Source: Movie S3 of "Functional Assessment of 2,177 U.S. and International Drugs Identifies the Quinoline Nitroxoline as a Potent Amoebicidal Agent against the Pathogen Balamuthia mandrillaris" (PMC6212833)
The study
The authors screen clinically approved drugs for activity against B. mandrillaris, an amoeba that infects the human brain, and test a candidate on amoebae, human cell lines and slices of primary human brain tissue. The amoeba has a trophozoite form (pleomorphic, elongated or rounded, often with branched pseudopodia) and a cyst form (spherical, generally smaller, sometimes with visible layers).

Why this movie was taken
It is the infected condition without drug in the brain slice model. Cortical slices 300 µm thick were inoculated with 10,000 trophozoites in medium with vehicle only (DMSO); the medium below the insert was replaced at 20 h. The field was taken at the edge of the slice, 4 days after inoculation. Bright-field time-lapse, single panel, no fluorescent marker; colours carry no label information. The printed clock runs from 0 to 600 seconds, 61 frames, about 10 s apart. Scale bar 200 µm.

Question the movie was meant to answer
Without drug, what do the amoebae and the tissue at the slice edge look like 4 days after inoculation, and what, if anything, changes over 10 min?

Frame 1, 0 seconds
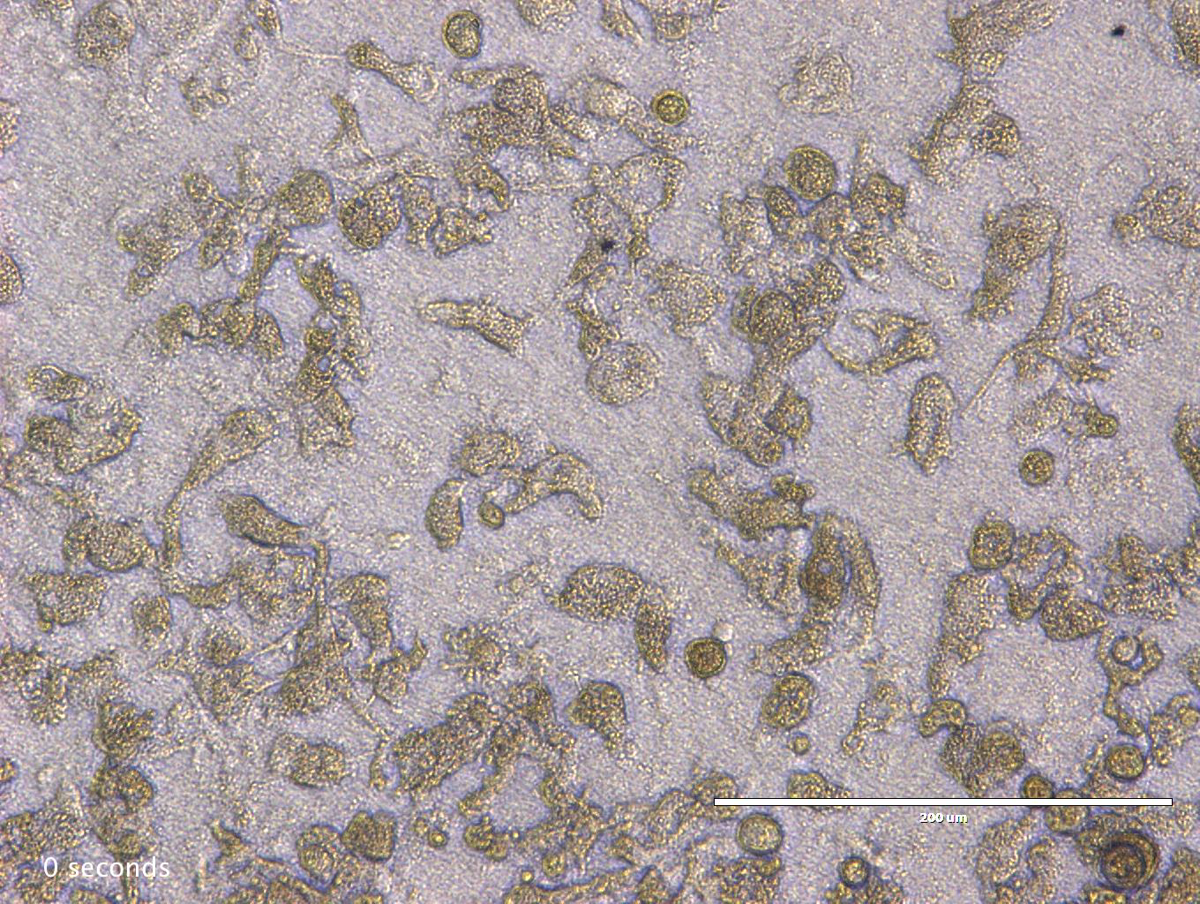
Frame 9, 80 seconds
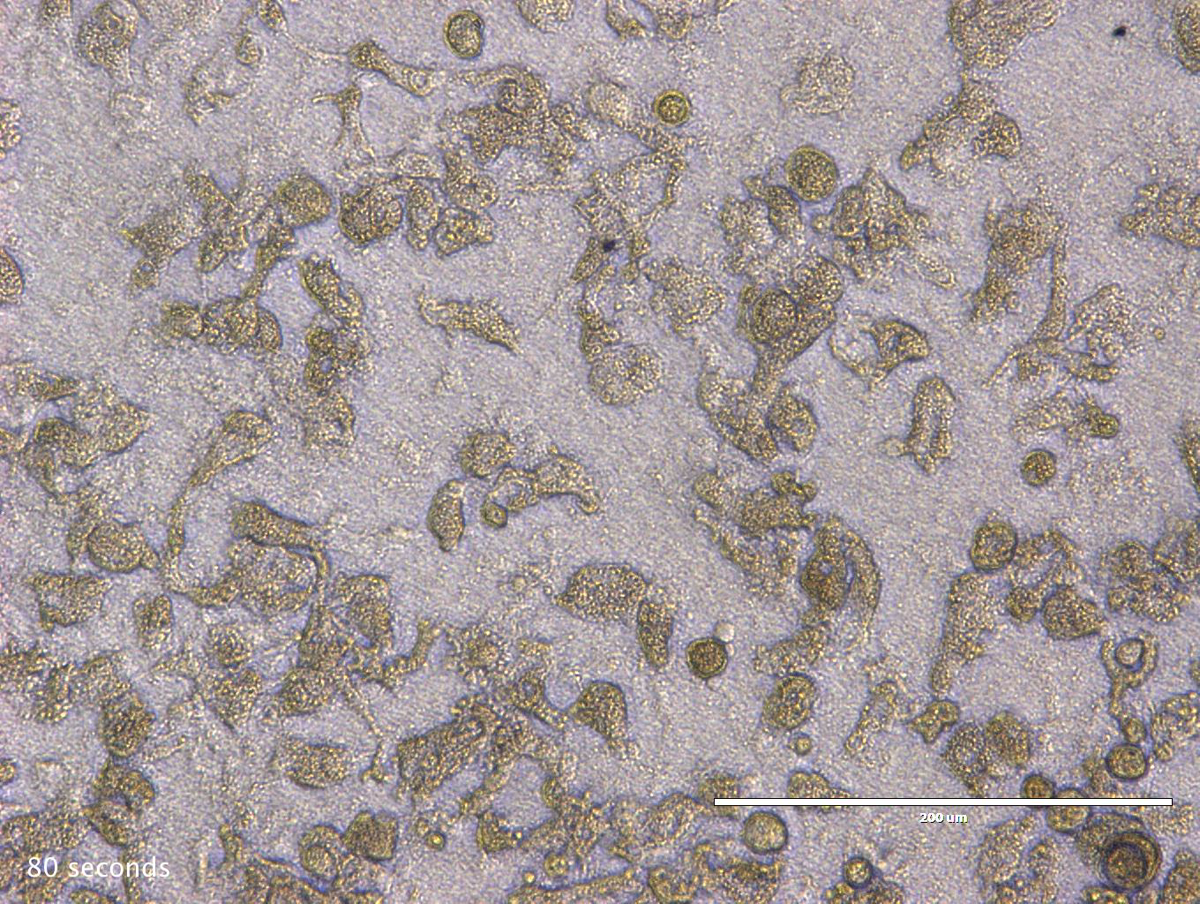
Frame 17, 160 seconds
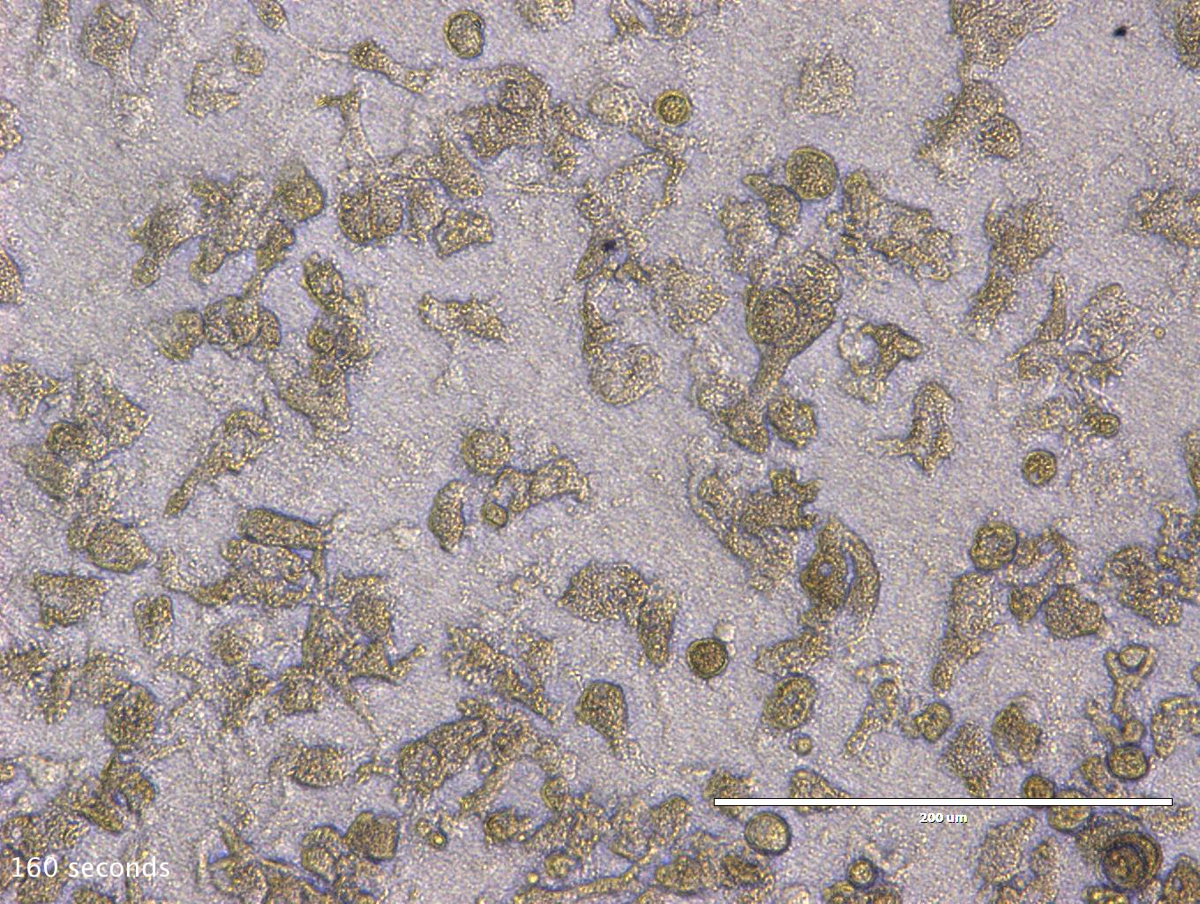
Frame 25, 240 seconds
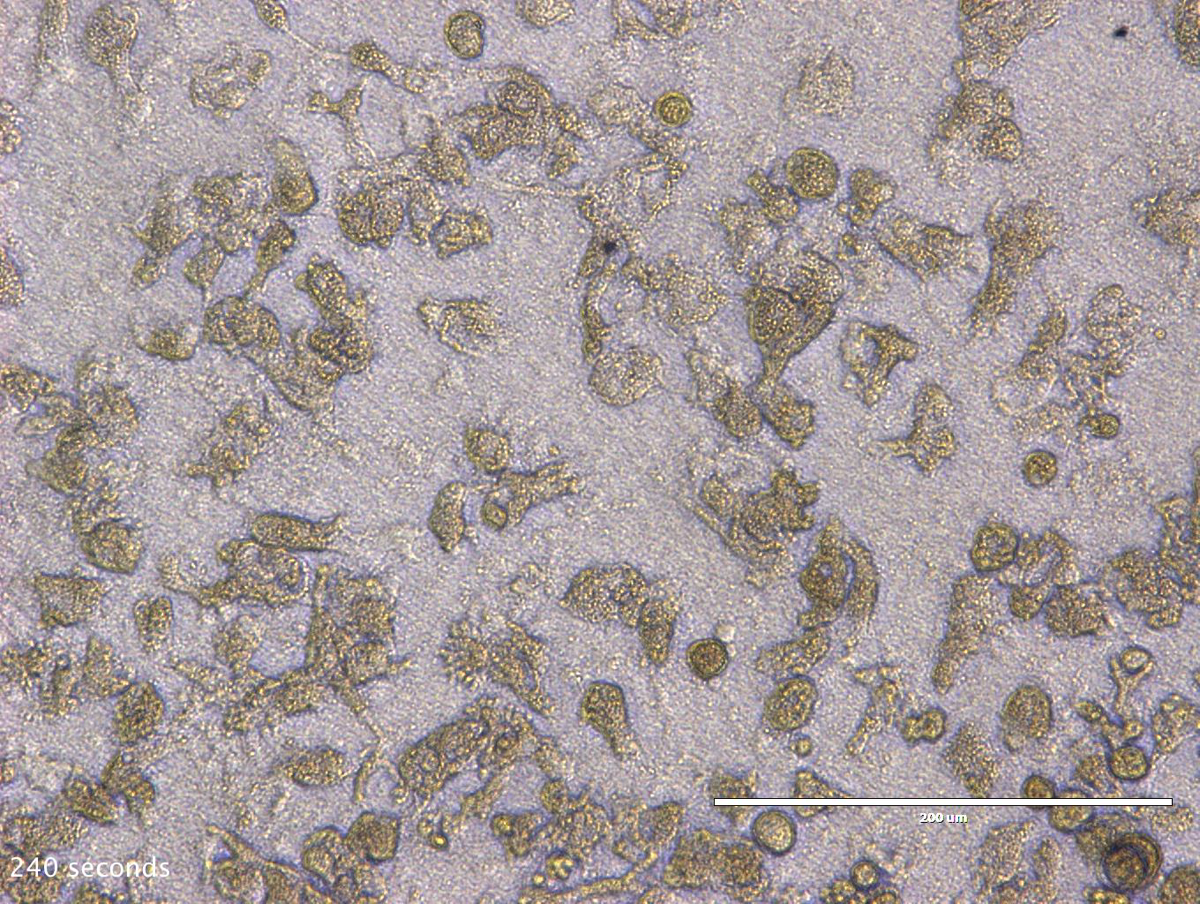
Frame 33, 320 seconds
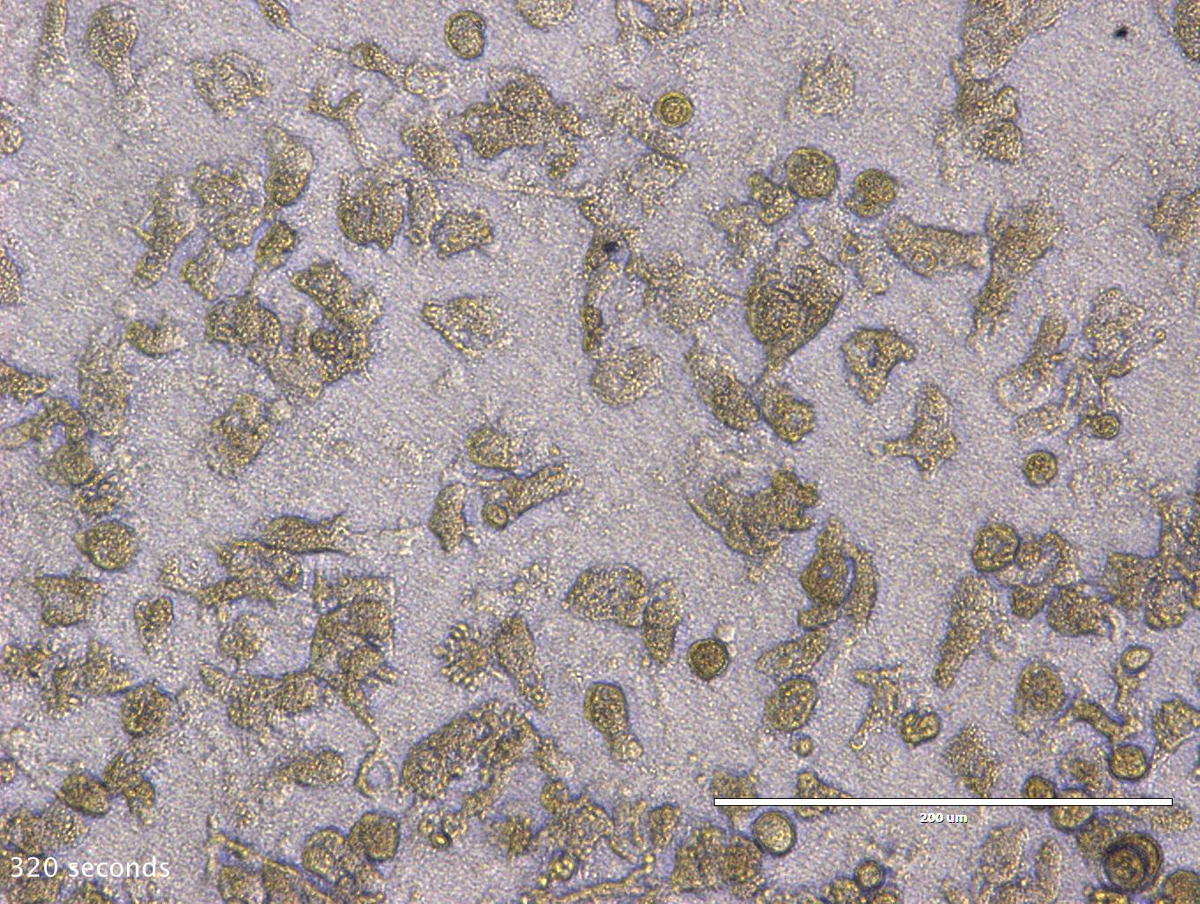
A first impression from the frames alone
One trophozoite keeps an evenly spaced ring of short, blunt projections while its neighbours remodel. Seen: the cell has fine radiating projections at the start. From about frame 21 to 61 it has a daisy-like ring of blunt, similar-sized projections and barely changes place. Neighbours extend and lose processes within a minute or two, and no other cell in the field is as regular. Known: the background describes trophozoites as elongated or rounded, often with branched pseudopodia, which is not this form. Inference: this could be a distinct adhesion, sensing or substrate-degrading state with short stable protrusions. It could equally be the end of a retraction, with cytoplasm beading on retraction fibres, which would explain why projections grow thicker and blunter without lengthening.

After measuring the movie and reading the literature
One brain amoeba wears short blunt fingers
In a ten-minute movie of amoebae at the edge of infected human brain tissue, one amoeba kept a fringe of about ten short, roughly evenly spaced fingers around its free edge while part of that edge crept outward a few micrometres, which looks like an unusually neat version of the branched pseudopods this amoeba is known for.

What the crown does cannot be settled from this movie: the tests that would show adhesion, sensing or degradation need labels that are not there, and only one cell shows it clearly (1 of 2 infected untreated movies).

The fringe itself is real. Among crowded amoebae at the edge of an infected brain slice, one trophozoite carries separate, dark-outlined, radial pegs on its free side. In frames 22-40 there are nine or ten over 240 degrees, spaced 24-28 degrees (SD 4-7), about 4-5 µm apart; at the start and at frames 43-49 it is less even. Only 0.3-1.8% of random rings match its score in frames 31-61, against 10.8% at frame 4, so the order develops during the movie. It is a partial ring, since a neighbour lies against its right side. It is not wholly unique: the cell just below grows similar pegs on part of its edge.

Is it stable? Two measures disagree. Linking pegs from frame to frame, six tracks last at least 36 of 40 frames, which 1 of 146 control rings equals. Yet the cell's image changes faster than the median cellular patch, and some pegs slide, end or appear. Peg positions are held while the cell changes shape.

Is it retracting? In three of eight edge sectors, at the lower left, the edge moves outward 4-9 µm whichever centre or smoothing I use; in the other five the result is small or depends on the centre. So beading on old retraction fibres does not explain the lower left, but is not excluded elsewhere. Template tracking saw little movement of the whole cell.

The simplest account, about 65%, is a trophozoite with many short finger-like pseudopodia, unusually well spaced. A specialised state keeps about 8%: long-lived pegs favour it, but there is one cell, no marker, and similar pegs on an ordinary neighbour. The other untreated infected movie, two minutes long, shows spiky and knobbly amoebae but no clear crown; the uninfected and drug-treated movies have few or no trophozoites to judge, and my automatic search was not specific.

The source paper does not mention it in the passages read. Fig 5 and Fig S3 are too low in magnification, and Fig S1A shows trophozoites with finger fringes. A later study describes rounder feeder-free trophozoites with short protrusions. What is left as new is the even spacing and minutes-long persistence in one cell, a modest addition to a known shape.

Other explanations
(1) Retraction fibres with beading cytoplasm, about 12%. For: blunt bead-like ends, finer look early, long-lived angular positions as fixed attachment points would give, no robust advance in 5 of 8 sectors. Against: outward advance at the lower left (3 of 8 sectors). Not excluded for the upper and left fringe. (2) Distinct adhesive, sensing or substrate-degrading state, about 8%. For: 6 long-lived peg tracks, regular spacing. Against: pixel persistence below the field median, looser spacing at frames 43-49, similar pegs on a neighbour, n = 1, no marker. (3) Blebbing, injured or pre-encystment cell, about 10%. For: blunt tips, slow cell. Against: pegs are elongated and radial, and the cell does not round up by frame 61. (4) Overlap, debris or refraction, about 5%. For: bright-field lensing makes granules look like beads, and a neighbour overlaps the right side. Against: separate dark outlines on the free side of one body.

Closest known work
Nearest opened: PMC6212833 (source), Fig S1A, same amoeba with finger-bearing margins. Left as new: one cell with a nearly even partial crown whose peg positions last minutes. PMC10513763 (opened, passages): feeder-free trophozoites 'rounder with short protrusions of cytoplasm'; same kind of cell, no even ring or dynamics in those passages. PMC9235117 (opened, passages): live trophozoites extend and shorten pseudopods, anchor, rotate, and push invadopodia-like structures into human cells; differs in being protrusions into host cells. PMC9312303 (opened, passages): trophozoites on neurospheroids round up within 4 min and lose projections; no crown. PMC1779809 and PMC3551664 (abstracts only): podosome rings in osteoclasts and a 'podonut' in microglia, a resemblance only.

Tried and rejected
Template tracking found little motion; the first version rounds to whole pixels per frame, the second has low correlation, so whole-cell displacement is not established either way. Texture-threshold edge finding failed (cell 20.7, background 22.2). Gradient edge finding was re-run with 3 centres and 2 smoothings, and the claimed advance at 100 and 180 deg did not survive. The automatic crown search is not specific, so absence in S1, S2 and S4 rests on looking; its first run gave no output. The peg-linking test was chosen after seeing the crown, and its controls are random positions in cell-rich areas, not outlined cells. The S2 daisy-like cell was rejected as internal granularity.

